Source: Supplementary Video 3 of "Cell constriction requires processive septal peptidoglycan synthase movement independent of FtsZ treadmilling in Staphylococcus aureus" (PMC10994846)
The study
The authors use live fluorescence and single-molecule imaging in S. aureus to ask how the movement of division proteins, the activity of septal cell wall (peptidoglycan) synthases and septum constriction relate to one another.

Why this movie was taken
To follow EzrA–sGFP, a fluorescent fusion to a direct partner of the tubulin homologue FtsZ, used as a proxy for FtsZ movement at the division site. Four labelled panels, left to right: COL (untreated parental strain); COL +PC190723 (FtsZ inhibitor); ColPBP1TP (COL mutant lacking the transpeptidase activity of the synthase PBP1); COL +DMPI (inhibitor of the lipid II flippase MurJ). Cells were grown and imaged at 37 °C; drugs were added before imaging and kept on. Greyscale signal is EzrA–sGFP. Cells lie in random orientations, so division planes are seen at different angles. Each frame is a deconvolved maximum projection of three planes 500 nm apart, every 3 s from 0 to 180 s (clock printed). Scale bar 2 µm.

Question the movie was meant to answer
How does EzrA–sGFP signal at division sites behave over three minutes in each panel, and does it differ between panels?

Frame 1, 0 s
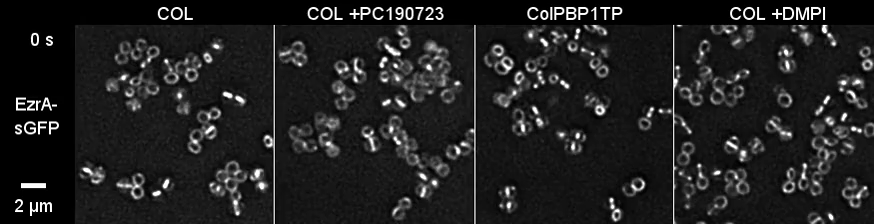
These Staphylococcus aureus cells are near-spherical cocci that divide by building a cross-wall inward from the midcell membrane. FtsZ polymers mark that site. EzrA, a membrane-anchored protein that binds FtsZ directly, reports where they lie. In other work, FtsZ filaments treadmill, adding subunits at one end and losing them at the other, so patches travel around the ring although individual molecules stay put. MurJ delivers the precursor lipid II across the membrane, and the synthase pair FtsW–PBP1 polymerises and crosslinks it into septal peptidoglycan.

The panels therefore interfere at different levels: PC190723 stabilises FtsZ filaments and blocks their turnover, the PBP1 mutant lacks crosslinking activity, and DMPI starves the synthases of substrate. If EzrA movement depends on wall synthesis, the last two should alter it; if FtsZ turnover drives it, mainly PC190723 should.

At 0 s all four populations have EzrA assembled at division sites. Septa seen edge-on appear as bright bars or paired spots, and those facing us as rings, often uneven around the circumference. Some cells also carry a fainter outline, probably EzrA in the peripheral membrane, so not every circle is a division ring. The cells are unsynchronised, and one frame cannot yet reveal movement.

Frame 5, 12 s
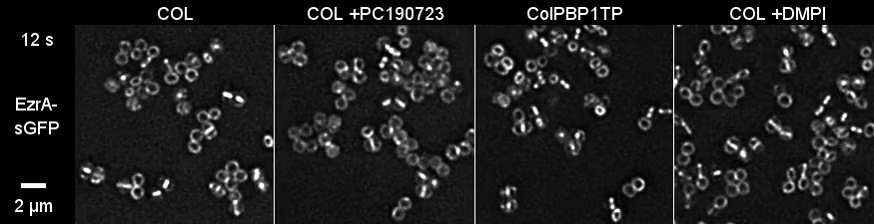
Division sites in all four populations hold their architecture over these 12 s, while EzrA within them is already being redistributed in three of the four. Bars, paired spots and rings keep their positions and approximate diameters, so no septum visibly constricts. That is expected, because closing a septum in *S. aureus* takes many minutes.

The redistribution is easy to see in an untreated COL cell with faint, patchy EzrA spread across its face. Its bright patches at 0 s, including one near the edge, give way to a different arrangement by 6 s and a more diffuse band by 12 s. This is probably a loose assembly in which short FtsZ filaments turn over and carry EzrA with them. No patch can be followed steadily in one direction here.

Around rings in COL, the PBP1 mutant and DMPI cells, the EzrA pattern changes about 1.5 to 2 times more over 9 s than over 3 s (mean-square change), as expected when patches keep moving. In PC190723 cells the two are nearly equal (1.15), so most of their flicker is noise around a fixed pattern. At treadmilling speeds of tens of nanometres per second, reported in other bacteria, a patch would cover only part of a ring in 12 s.

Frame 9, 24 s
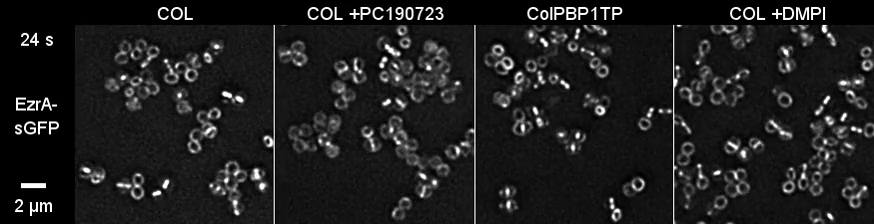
The loosely organised EzrA in the faint COL cell keeps rearranging, while compact division sites hold their form. Across that cell's face, the diffuse band at 12 s breaks into streaks by 15 s. A brighter patch then stands out near one edge at 18 s and is still there at 24 s, so at least some clusters outlast a single 3 s frame. The intense spot in the neighbouring cell stays put, which argues against focus drift, and independent noise would not carry a pattern from one frame to the next.

Probably short, sparse FtsZ filaments assemble and disassemble here. In dense septa, many overlapping filaments can turn over without changing the overall outline, so a steady bar does not mean static FtsZ.

Rings bear this out: their outlines persist in every panel, but EzrA around them keeps changing in COL, the PBP1 mutant and DMPI cells, with about twice as much change over 9 s as over 3 s. In PC190723 cells it changes little beyond flicker (1.2 times). That fits FtsZ filaments held in place by the drug, and turnover that needs neither PBP1 crosslinking nor lipid II supply.

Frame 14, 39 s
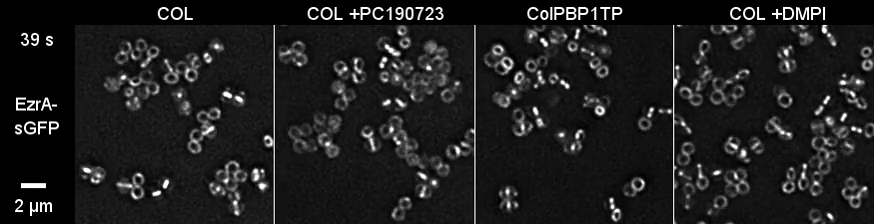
Untreated COL cells now show two behaviours of loosely assembled EzrA. In the faint cell followed so far, the mottled pattern changes from frame to frame, with no cluster dominating and no ring forming by 39 s. A second patchy cell nearby, just beyond a small ring, keeps brighter clusters at one side and near its upper edge for most of this interval, although their relative brightness fluctuates. Sparse FtsZ filaments may turn over in the first cell while larger bundles hold EzrA longer in the second. A difference in viewing angle or signal strength could also explain this.

A complete outline does not stop EzrA from moving either. In the upper of two open rings above the faint cell, EzrA gathers into a brighter arc on one side by 33 to 39 s.

The small ring between the patchy cells is the first sign of constriction. Its outer edge barely changes, but its hole is filling: signal at the centre rises from about 15% of the rim at 0 s to 29% at 39 s.

Ring patterns also keep changing in the PBP1 mutant and DMPI cells, and much less in PC190723 cells, whose outlines and patches both persist.

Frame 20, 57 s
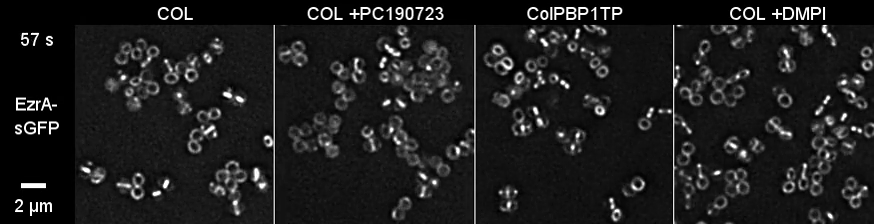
EzrA in the faint untreated COL cell is still turning over without settling into a ring. The mottled pattern at 39 s becomes several separate spots around a darker centre at 45 s, blurs by 48 s, and is denser toward the middle by 54 to 57 s. The spotted circle lasts about one frame, so it is not evidence of ring completion.

A dim EzrA spot also becomes distinct beside the compact bright one next to this cell at 54 s and remains at 57 s. It could be newly recruited EzrA or a cluster in the peripheral membrane.

The upper of the two open rings loses its open centre: from 45 s to 57 s EzrA extends across its face, at more than half the rim brightness. EzrA redistribution or a tilt of the ring could do this.

Two septa that look nearly closed begin to let go of EzrA. In COL, a bright spot within a faint outline, beside a small tilted ring, loosens and sends out an arc at 48 to 51 s. In PC190723 a compact spot fades by 57 s, so this late step can proceed with FtsZ stabilised.

In the PBP1 mutant, patches in one small cell group rearrange around bars that keep their orientation, so EzrA stays mobile there.

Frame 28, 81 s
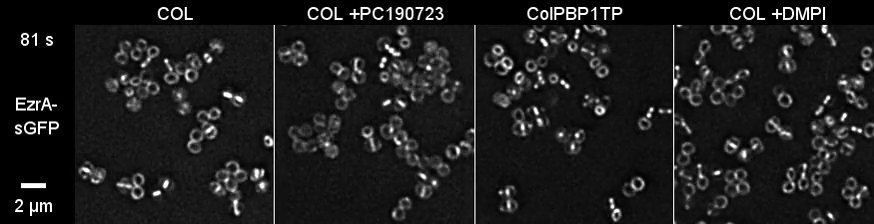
Untreated COL septa reach the end of closure in this interval. The bright spot within a faint outline, beside the small tilted ring, breaks up between 63 and 78 s into EzrA spread over the cell. A similar spot in the upper cell of an isolated pair stays compact but starts to dim by 81 s. Probably these septa have nearly closed, so FtsZ disassembles and EzrA returns to the membrane. In PC190723 a comparable spot is also lost by 81 s, so stabilised filaments do not prevent this step.

EzrA in the faint COL cell keeps moving between clustered and diffuse states. The dense centre at 57 s gives way by 66 to 72 s to discrete patches near the cell edge. One, low on the rim, persists for several seconds before the signal blurs at 78 s and becomes patchy again by 81 s. The dim spot beside the compact neighbour remains distinct until 66 s and then disappears; no path can be traced.

In the PBP1 mutant and DMPI, patches around rings keep changing, whereas PC190723 rings mostly keep theirs. The small COL ring goes on closing, its centre now at about 39% of the rim, and some edge-on COL bars are shorter than at 0 s.

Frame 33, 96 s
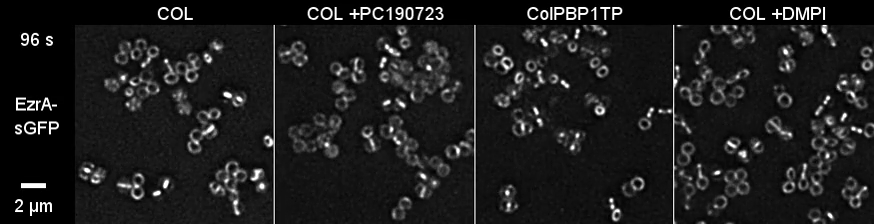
A second COL septum releases its EzrA. The bright spot in the upper cell of the isolated pair is still compact at 93 s, but by 96 s it is dimmer and spread over the cell in patches. That cell now resembles the faint one followed from the start, so the faint cell may also have finished a septum recently rather than be building its first ring. Beside the tilted ring, the EzrA that dispersed earlier gathers again near the cell middle at 84 to 93 s and then spreads, so release is not a single clean step.

In the faint cell, the mottled signal at 81 s becomes more even by 84 to 87 s. A patch then stands out at the upper edge nearest the open background at 90 to 93 s, and several separate spots are present by 96 s. The compact spot beside it loses its irregular extensions and is rounder by 96 s.

In PC190723 a bright spot beside a short bar begins to dim, so late septa there also reach this stage. EzrA patches around PC190723 rings still mostly hold their positions, while those in COL, the PBP1 mutant and DMPI cells keep rearranging.

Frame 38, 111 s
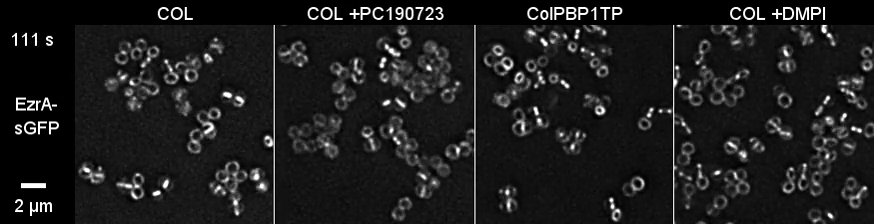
EzrA in the faint untreated COL cell remains unsettled. The separate spots at 96 s give way to a patch along the outer edge at 99 s, spread into an even mottle by 102 to 105 s, and end denser toward the cell middle at 111 s. Clusters last only a few seconds, as expected if short FtsZ filaments keep falling apart.

Beside this cell, a dim EzrA spot reappears next to the compact bright one at 105 s and stays through 111 s, on about the same side as the spot that faded after 66 s. Its return suggests a place where EzrA repeatedly gathers; no path connects the two appearances.

In the upper of the two open rings above, EzrA concentrates into one intense focus near the outer side at 99 to 105 s, then spreads along that side by 111 s. Bright foci can therefore form and dissolve within a ring in about 10 s.

The small COL ring continues to close, its centre rising to about half the rim brightness. In PC190723 the spot beside the short bar keeps fading, while patches around its rings hold still. Those in the PBP1 mutant and DMPI cells keep changing as they do in COL, so EzrA movement differs with FtsZ inhibition, not with either block to wall synthesis.

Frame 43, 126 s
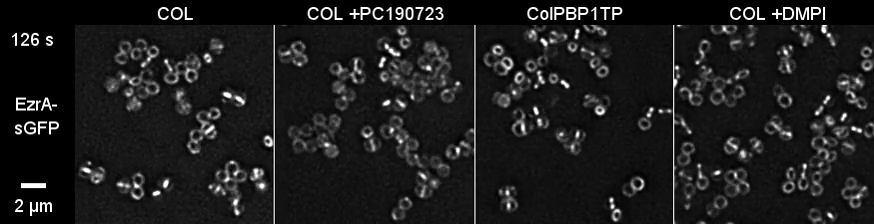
EzrA in the faint untreated COL cell still gathers and disperses without forming a division ring. Small patches stand out at 114 to 117 s, mainly toward the outer and lower part of the cell, then merge into a more even mottle by 120 s. By 126 s a brighter spot lies near the middle of its face. This fits sparse FtsZ filaments turning over in a cell that is either before ring assembly or has recently finished a septum; two minutes are too short to tell which.

The dim EzrA spot beside the compact neighbour varies in brightness but remains on the same side, clearest around 120 s. This favours a recurring or stationary site of accumulation over a patch travelling past.

Patches in the small PBP1-mutant group again differ from 111 s while its bars keep their orientation, so EzrA stays mobile without PBP1 crosslinking. DMPI rings also keep rearranging.

In PC190723 the spot beside the short bar loses its compact form as its EzrA spreads, although patches around nearby rings stay in place. The drug therefore stops most movement around rings without stopping a late septum from shedding EzrA. The small COL ring keeps closing slowly.

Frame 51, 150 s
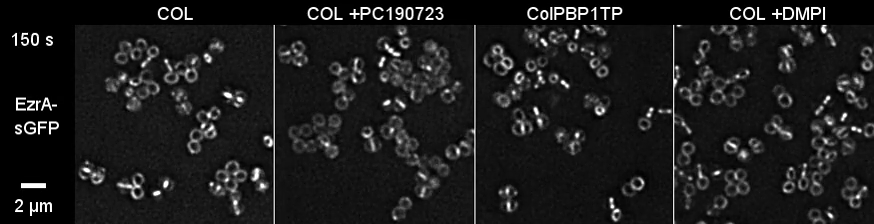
EzrA in the faint untreated COL cell keeps regrouping without forming a ring. The spot near the middle of its face at 126 s gives way to a mottle denser toward the lower side facing its neighbours by 138 to 147 s. At 150 s it breaks into separate puncta, which fits sparse FtsZ filaments that keep reassembling.

In the upper of the two open rings, EzrA is gathered on the upper side and partly across the face from 135 s to 150 s, while the ring below stays open. It did the same more strongly at 45 to 66 s, so this is one of several swings. EzrA redistribution or a slight tilt could explain them. The outer diameter does not shrink, so this is not constriction.

The small COL ring does constrict. Its centre has risen from about half to over 60% of the rim brightness, leaving only a small notch, and edge-on COL bars are also shorter than at the start. In PC190723 the spot beside the short bar has dispersed by 135 s.

Beside the faint cell, the dim companion spot becomes a short extension of the compact one by 147 s, with no traceable path. PC190723 rings keep their EzrA patches in place; PBP1-mutant and DMPI rings keep rearranging.

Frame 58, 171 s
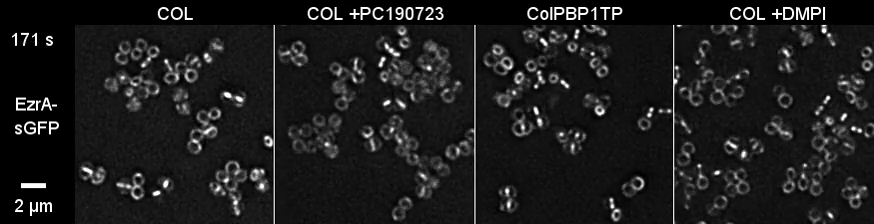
EzrA in the faint untreated COL cell is still regrouping. Its puncta at 150 s give way to short streaks around a darker middle at 156 to 162 s, then to an even mottle by 165 to 168 s. This again fits sparse FtsZ filaments turning over.

The upper of the two open rings regains its open centre by 156 to 162 s and, despite brief mottling at 168 s, is open again at 171 s. As in its earlier swings, the unevenness was reversible, which fits transient EzrA redistribution or a slight tilt.

The compact neighbour shows a bright spot within a fainter surrounding outline and has lost about a quarter of its brightness since the start. It is probably a nearly closed septum beginning to release EzrA, with the dim companion spot being peripheral-membrane EzrA. The isolated-pair cell that released its spot earlier stays patchy, with no new ring.

Many DMPI cells look about 10% fainter together at 171 s, within a single frame, probably from a focus shift rather than EzrA loss. Around DMPI and PBP1-mutant rings EzrA still rearranges from frame to frame; PC190723 rings still change little. Edge-on COL bars remain shorter than at 0 s, so some septa have constricted over this time.

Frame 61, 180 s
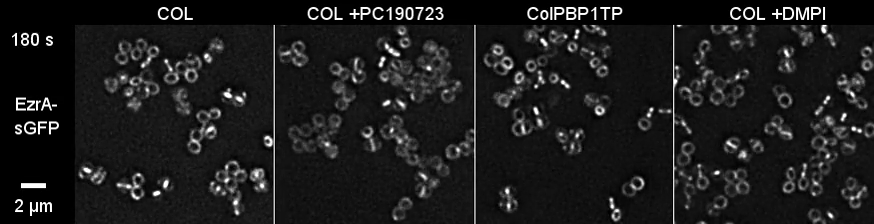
EzrA in the faint untreated COL cell ends the movie still unsettled. A patch at its lower edge at 174 s fades into a more even mottle by 177 s, and by 180 s the signal is patchy around a darker middle. The compact neighbour broadens at 174 to 177 s and is again a spot within a faint outline at 180 s.

Over three minutes most division sites stay in place, but some progress. In COL the small ring's hole has largely filled, clean edge-on bars have shortened by about 0.1 µm, and two nearly closed septa have released their EzrA. PC190723 septa also narrow and shed EzrA foci, so late constriction continues with FtsZ stabilised, as reported before for *S. aureus* septa that had already started (PMC12272431).

EzrA movement separates the panels. Patterns around COL, PBP1-mutant and DMPI rings lose most of their resemblance within 9 to 15 s, with movement in both directions at roughly 30 to 35 nm/s; in PC190723 they stay partly alike beyond 18 s. FtsZ movement therefore does not appear to need PBP1 crosslinking or lipid II supply. PC190723 signal has also fallen by about a quarter, against 5% in COL; bleaching, focus or EzrA release could explain that.

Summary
S. aureus* divides by building a cross-wall inward from a midcell ring of FtsZ filaments. EzrA binds FtsZ at the membrane and reports where those filaments lie. MurJ supplies lipid II, and FtsW–PBP1 polymerises and crosslinks it into the septum. At 0 s all four populations have EzrA in bars, paired spots or rings, depending on viewing angle. Most sites persist to 180 s while EzrA within them moves. Patches around COL, PBP1-mutant and DMPI rings rearrange within about 10 s; those in PC190723 cells largely stay put. Some septa also progress. A small COL ring steadily fills its hole (15% of rim brightness at 0 s, 29% at 39 s, about 60% at the end), and clean edge-on COL bars shorten by about 0.1 µm. Nearly closed COL septa release their EzrA at about 63–78 s and 96 s, and PC190723 septa do so by about 57–81 s and 135 s. One large COL ring becomes uneven and recovers repeatedly (45–66, 99–105, 135–150 s) without shrinking.

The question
The movie answers this. EzrA moves around division sites in COL and keeps moving when PBP1 transpeptidation is lost or lipid II supply is blocked, but hardly at all when FtsZ is stabilised. Ring patterns change about twice as much over 15 s as over 3 s in COL (2.1), the PBP1 mutant (2.2) and DMPI (1.8), against 1.3 in PC190723. Movement runs both ways at roughly 30–35 nm/s in the first three; almost none is detected in PC190723. So EzrA movement, and by inference FtsZ treadmilling, depends on FtsZ turnover rather than on septal wall synthesis. The speed comes from pooled rings at mixed angles, so small differences between COL, the PBP1 mutant and DMPI are not settled.

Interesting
First, late septa shed EzrA with FtsZ turnover blocked. PC190723 foci disperse and some bars shorten, so closure that has begun probably does not need treadmilling, as reported before for *S. aureus* (PMC12272431). Confidence is moderate, because few septa are seen and signal fades. Membrane dye with pulse-labelled wall synthesis would show whether these septa really close.

Second, edge-on bars shorten at a median of about 36 nm/min in COL, 24 in PC190723, 21 in the PBP1 mutant and 13 in DMPI. This would fit constriction limited by wall synthesis while FtsZ movement is not. Confidence is low, with 6–11 bars per panel. Longer movies with kymographs across many septa would test it.

Third, a COL cell that released its EzrA at 96 s comes to resemble the faint patchy cell. Patchy EzrA may therefore mark cells between one septum and the next ring. Its pattern persists over 3–9 s while background noise does not, so the clusters are real. Confidence is moderate for turnover and low for cell-cycle stage. Two-colour FtsZ imaging followed to the next division would decide.

